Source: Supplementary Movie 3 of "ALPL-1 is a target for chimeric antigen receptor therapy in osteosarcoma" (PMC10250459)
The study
The authors build two CARs, OSCAR-1 and OSCAR-3, from the antibodies TP-1 and TP-3, which were raised against human osteosarcoma cells. They put them into human T cells and test how these T cells behave with tumour and healthy cells in culture and in mice.

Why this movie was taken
It is one of three matching live calcium recordings, with mock T cells (Movie 1), OSCAR-1 T cells (Movie 2) and OSCAR-3 T cells (Movie 3, this one). T cells loaded with the calcium dye Fura-2 AM were added to a layer of OSA human osteosarcoma cells seeded the day before. T cell calcium, from the ratio of fluorescence excited at 350 and 380 nm, is colour-coded from blue (low) to red (high). The grey signal is not explained in the text. Single panel; images every 20 s for 80 cycles, about 27 min (the file has 83 frames). No clock is visible in the first and last frames. The stated scale bar is 50 µm, but it is not evident in those frames.

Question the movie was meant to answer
Does calcium in OSCAR-3 T cells change while they are on OSA cells, and if so, in which cells, when and for how long?

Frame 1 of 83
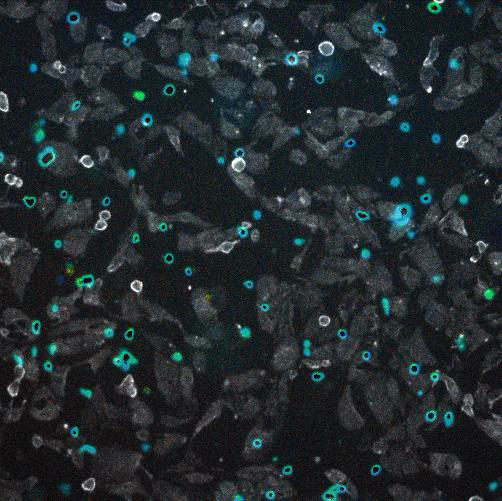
Human T cells carrying OSCAR-3 are settling onto OSA osteosarcoma cells, and most still have low to low-intermediate calcium. The dim, spread, elongated cells are probably the adherent OSA layer, while the brighter rounded grey cells may be tumour cells that are dividing, poorly attached or dying. The small, round, ratio-coded cells are the Fura-2-loaded T cells, some over or beside tumour cells and others over gaps. A few diffuse ratio-coded patches are probably T cells still above the focal plane, so contact times will differ between cells.

In CAR T cells generally, antigen binding clusters the receptor and triggers ITAM phosphorylation, with PLCγ1 then making IP3. IP3 empties ER calcium, and STIM proteins open ORAI channels, so influx can hold calcium high and drive NFAT and support granule release. A rise in the Fura-2 ratio would therefore report early signalling, but not killing itself.

A few T cells already sit at intermediate ratios, and scarcely any signal reaches the high end; the faint intermediate-to-high specks are too weak to call responding cells. The hollow centres of many T cells may reflect saturation or masking, so I would not read them as low nuclear calcium. The population looks largely unactivated, although contact may precede this frame. The test is whether individual cells now rise, and whether they do so on OSA cells.

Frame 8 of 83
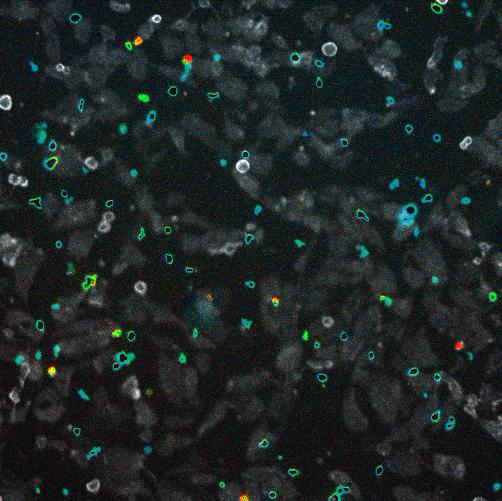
Individual OSCAR-3 T cells are now switching on calcium signalling, one by one. One T cell over the tumour layer reaches a high ratio by frame 5 and is still high about a minute later. Several others follow over the next minute, while most T cells stay low to intermediate. A T cell at the end of an elongated OSA cell stays in place at a low ratio, passes through intermediate and is high in patches about 40 s later, so contact seems to precede its rise. Other T cells are still landing: one comes into focus by frame 5 from a blurred disc and stays low.

Such staggered, steep rises fit each cell crossing a signalling threshold after CAR engagement, probably with IP3-driven store release and then ORAI influx. A medium-wide disturbance should raise the cells together. Most responders lie on or beside grey cells, but T cells that touch them without responding show that apparent contact is not sufficient. The matching mock recording has more T cells in view, yet hardly any are high at this stage, so spontaneous spikes probably explain few of these rises. The slight ratio shift at many thin rims may come from focus and masking, so I would not count those cells as responding.

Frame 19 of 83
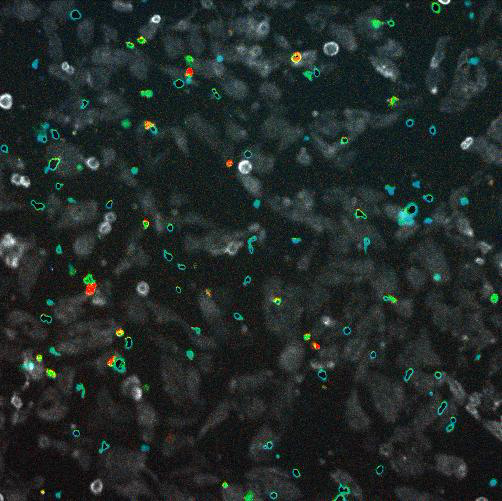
OSCAR-3 T cells keep joining the response one by one, and those already activated now diverge in how long they hold calcium high. One T cell climbs from low to high within about two minutes, then falls back to intermediate over the next minute or so. Several early responders also decline partway. Others hold: a cell in a pair over the tumour layer stays high for roughly three minutes, as does one beside a grey cell that was low at the start. Another low cell, almost touching a bright rounded grey cell, rises only in the last 40 s or so.

The brief peaks probably reflect store release followed by pump clearance, while the plateaus more likely need continued CAR signalling and ORAI influx. Adjacent T cells can be high and low at once, which supports triggering within each cell. One high cell fades from view without passing through low ratios, so focus or dye loss is possible, and it does not count as recovery. Most T cells remain unresponsive.

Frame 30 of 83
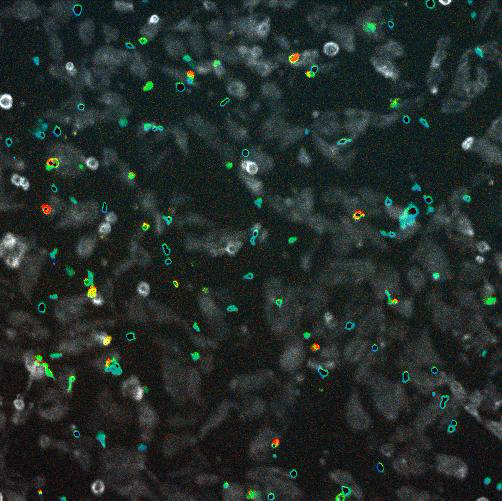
Further OSCAR-3 T cells cross threshold while earlier responders settle into different calcium patterns. Beside the tumour layer, an elongated, low-to-intermediate T cell jumps to high within a single 20 s step, becomes compact, and stays high for at least 100 s. Another, over a dim OSA cell, climbs over minutes, and one lying on an OSA cell is high only at the end.

Recovery also varies. The T cell almost touching a bright rounded grey cell falls back within 40 s, so that rise was a brief spike. The high cell of the earlier pair drifts to upper-intermediate over minutes, whereas a T cell on a grey cell near the top stays high to upper-intermediate throughout, probably through sustained CAR signalling and ORAI influx.

One T cell at an OSA cell's end, a responder since the first minutes, declines, then rises again as it shifts inward, suggesting renewed engagement. The tumour cell's end draws in with it, and its peak grey signal nearly doubles in about 100 s. Grey signal also creeps up slowly across this field and the mock one, but this change is local and abrupt, so the tumour cell is probably contracting at the contact. Whether it is injured is not reported. Most T cells remain low.

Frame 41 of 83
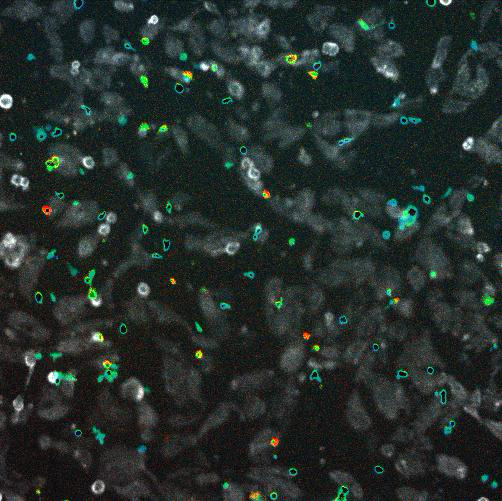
OSCAR-3 T cells now separate more clearly into brief, fluctuating and sustained responders, so calcium duration seems to be set within each cell. Beside one dim OSA cell, a low-to-intermediate T cell climbs to high by about 80 s and is back down a minute later, whereas its neighbour stays high throughout. That plateau probably reflects continued CAR signalling and ORAI influx, with weak or lost engagement a possible reason for the neighbour's brief spike.

Another T cell beside the tumour layer rises within 40 s, dips, then peaks again, suggesting repeated calcium release or fluctuating influx. Recruitment continues: a T cell that has waited at low calcium just off the tip of an elongated OSA cell for minutes closes onto it, stays low for at least another minute, then reaches high within 40 to 60 s. Contact clearly comes first here, and the delay suggests it must still gather enough CAR signal. Meanwhile, a T cell on the right-hand tumour layer falls from high to low-intermediate in about two minutes.

Two OSA cells condense into compact, bright bodies where T cells touch them: one between two T cells near the top, and one beside clustered T cells, where peak grey signal triples within about 100 s. T cells beside both sites had been high in the preceding minutes. Contraction after lytic attack is plausible, but killing is not established. Most T cells remain low to intermediate.

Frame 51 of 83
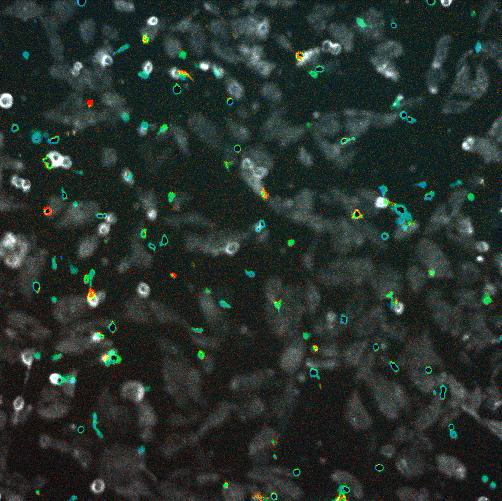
Some OSA cells now collapse where OSCAR-3 T cells touch them, making tumour-cell injury more likely than before. One broad, dim OSA cell contracts into a bright, lobed body within about 40 s, too fast for ordinary mitotic rounding. The T cell on it is at intermediate calcium now, but it was high several minutes earlier, about seven minutes after first reaching high by the time the collapse starts. A low current ratio therefore does not rule out earlier triggering.

OSA cells at three other T cell contacts condense in the same two minutes, one of them beside a T cell near the top that has been high or nearly so for most of ten minutes. T cells at the other two sites were not seen high beforehand, so a visible calcium peak does not always precede collapse. Cortical contraction after perforin and granzyme delivery is plausible, though the movie does not report either, and the grey brightening may simply be signal concentrated in a thicker cell. In the matching mock recording such sudden condensation is almost absent, which points to the CAR rather than the culture conditions.

Recruitment continues: a low-calcium T cell on a dim OSA cell jumps to high within 20 s, becomes compact and stays high for the next minute. The T cell beside a dim OSA cell remains high throughout, consistent with continued ORAI influx. One other high T cell falls to intermediate within about 40 s, and another shrinks and dims, so focus or dye loss is possible there.

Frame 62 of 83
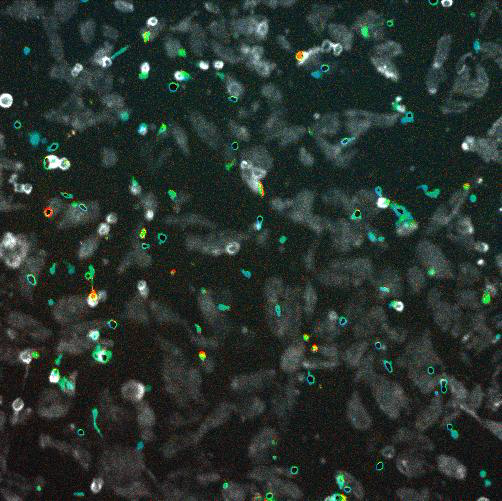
Calcium signalling in the responding OSCAR-3 T cells is now mostly a mix of short spikes and a few long plateaus. Four T cells stay high or nearly so for most of these nearly four minutes: beside the dim OSA cell, on a bright lobed tumour body, near the top, and at the tip of the elongated OSA cell. Their CARs probably remain engaged, with ORAI influx balancing pump clearance.

By contrast, an intermediate T cell in the lower middle climbs to a clear peak, then drops within about 40 s, while its neighbour stays mostly high. Another, beside a rounded grey cell with a trailing process, spikes for only about a minute without leaving, so a calcium fall need not mean detachment. A T cell over the right-hand tumour layer declines from upper-intermediate to low-intermediate over a few minutes, and a few others are only now rising.

No new broad OSA cell clearly collapses, although the tumour material enclosed by clustered T cells keeps brightening slowly. One isolated rounded grey body turns lobed with no visible T cell touching it, so shape change alone cannot be credited to T cell attack.

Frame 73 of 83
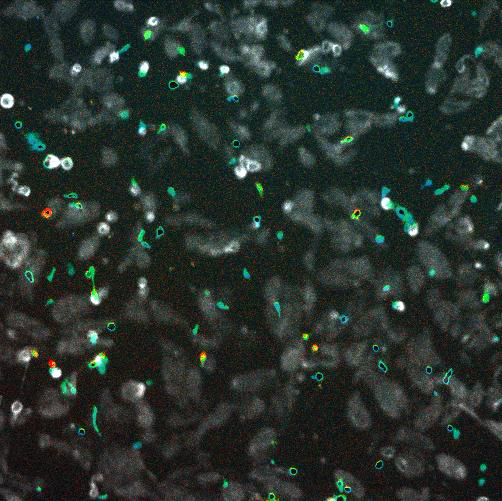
Long calcium plateaus in the OSCAR-3 T cells are now starting to give way. The T cell beside the dim OSA cell stays high, but the ones on the bright lobed tumour body and near the top each drop to intermediate within about a minute, partly recover, then fall again, staying in place. Weakening CAR signalling or intermittent ORAI influx could explain this without detachment.

Contact loss may also matter. At the tip of the elongated, lobed OSA cell, the tumour cell contracts into a brighter, compact mass while its T cell is still high. The T cell is left behind across a gap and falls to intermediate within about 40 s, consistent with a broken CAR contact. Here retraction comes first and the calcium fall follows.

Recruitment continues. A low T cell on a rounded grey body shortens, rises within about a minute and stays high to the end; another, on the right-hand layer, holds for two minutes. One spikes for under a minute, and one falls and peaks again without leaving.

Beside the clustered T cells, an OSA cell condenses into a bright, compact body, with no high-calcium T cell seen there beforehand. Another rounds at one end with no visible T cell there, so killing remains unproven.

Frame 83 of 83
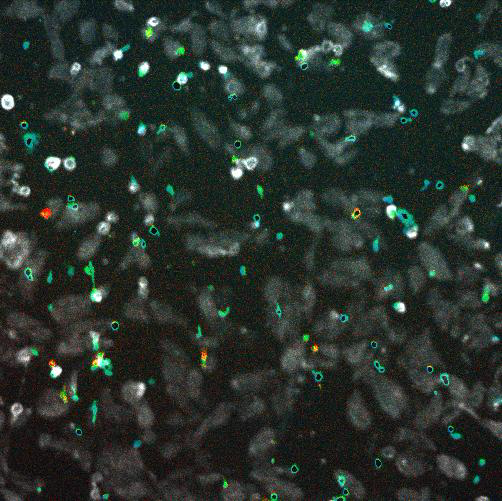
The OSCAR-3 T cells end the recording with a few sustained calcium signals, while several others recover. The T cell beside the dim OSA cell stays high to the end, about 19 min in all, so its CAR probably remains engaged and ORAI influx keeps matching clearance. The T cell near the top has lost its plateau but drifts only to mid-intermediate, not to low. Another, lying on an OSA cell, returns from a lift of about a minute at intermediate to low within about 100 s. Both stay in place, so signalling can fade without obvious detachment.

Elsewhere, a T cell drops to intermediate within a minute and then climbs back to high, as expected if influx or store release is intermittent. At a dim OSA cell on the left, a low T cell rises within about 40 s, spreads over it and stays raised.

No further OSA cell clearly collapses. Over the movie, responses are staggered, confined to a minority of T cells, and last from under a minute to many minutes. In the matching mock recording, only about 3% of tracked T cells reach high ratios, against about 20% here, so most of these responses probably depend on OSCAR-3.

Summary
OSCAR-3 T cells settle onto OSA osteosarcoma cells mostly round, with low to intermediate calcium. Over about 27 min a minority respond one by one. The first clear rise comes by about 1.3 min (frame 5), many more follow by 6 min (frame 19), and recruitment continues to the end. Rises usually take 20 s to about two minutes, then diverge into spikes of about a minute, repeated peaks, or plateaus. CAR clustering probably drives IP3-mediated store release, with ORAI influx sustaining plateaus and pumps ending spikes. One T cell beside a dim OSA cell is high from about 8 min (frame 25) to the end.

From about 9 min (frame 28) to 22 min (frame 66), OSA cells touched by T cells contract into bright, compact bodies, four of them at about 14 to 16 min. Sudden condensation of this kind is rare in the mock recording (3 events, against 21 here and 38 with OSCAR-1). Lytic attack is therefore likely, though no death marker is described, and some tumour cells also change shape with no visible T cell touching them. Several plateaus weaken after about 20 min while their T cells stay in place.

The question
Largely answered. T cell calcium clearly changes, and in individual cells: about 20% of T cells followed for at least 20 frames (23 of 113) reach a high ratio, against about 3% in the mock recording (16 of 512) and 23% with OSCAR-1 (55 of 240). About 87% of responders spend most of their time on or right beside OSA cells, against 53% of non-responders, which is about the chance level. Onsets run from just over 1 min to near the end. Duration varies from under 40 s to about 19 min in the longest plateau (frames 25 to 83). Contact precedes the rise in the cells where both are visible; one T cell stays low for at least a minute after closing onto an OSA tip (frames 35 to 41). Contact is not sufficient, since many T cells on OSA cells stay low. The comparison supports dependence on the CAR, but rests on one field per condition, with many more T cells in the mock field and fractions from automatic tracking.

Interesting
First, calcium peaks tend to come before tumour collapse rather than with it. At about eight of eleven condensing contacts, a T cell nearby had been high in the preceding minutes; in the clearer cases collapse began about 5 to 11 min after the first high ratio. T cells on collapsed bodies are often back at low to intermediate calcium (frames 62, 83). At the other three contacts no earlier peak was seen. I am moderately sure of the order, not its cause. Tracking each pair with a death dye and a degranulation marker would test it.

Second, many T cells change from round to elongated, some with long processes, one attached to a bright tumour body (frames 1, 62, 83). T cells also elongate in the mock recording, so crawling alone could explain much of it, though some may be holding a target. I am fairly sure of the shape change. Actin imaging in OSCAR-3 and mock cells would separate these.

Third, apart from one early responder, T cells at lower right mostly stay low through frame 62, although OSA cells are nearby. They may lack the CAR, meet antigen-poor tumour cells, or be out of focus. I have low confidence in the regional difference. Labelling CAR and target antigen, with several fields and an ionomycin control, would test it.

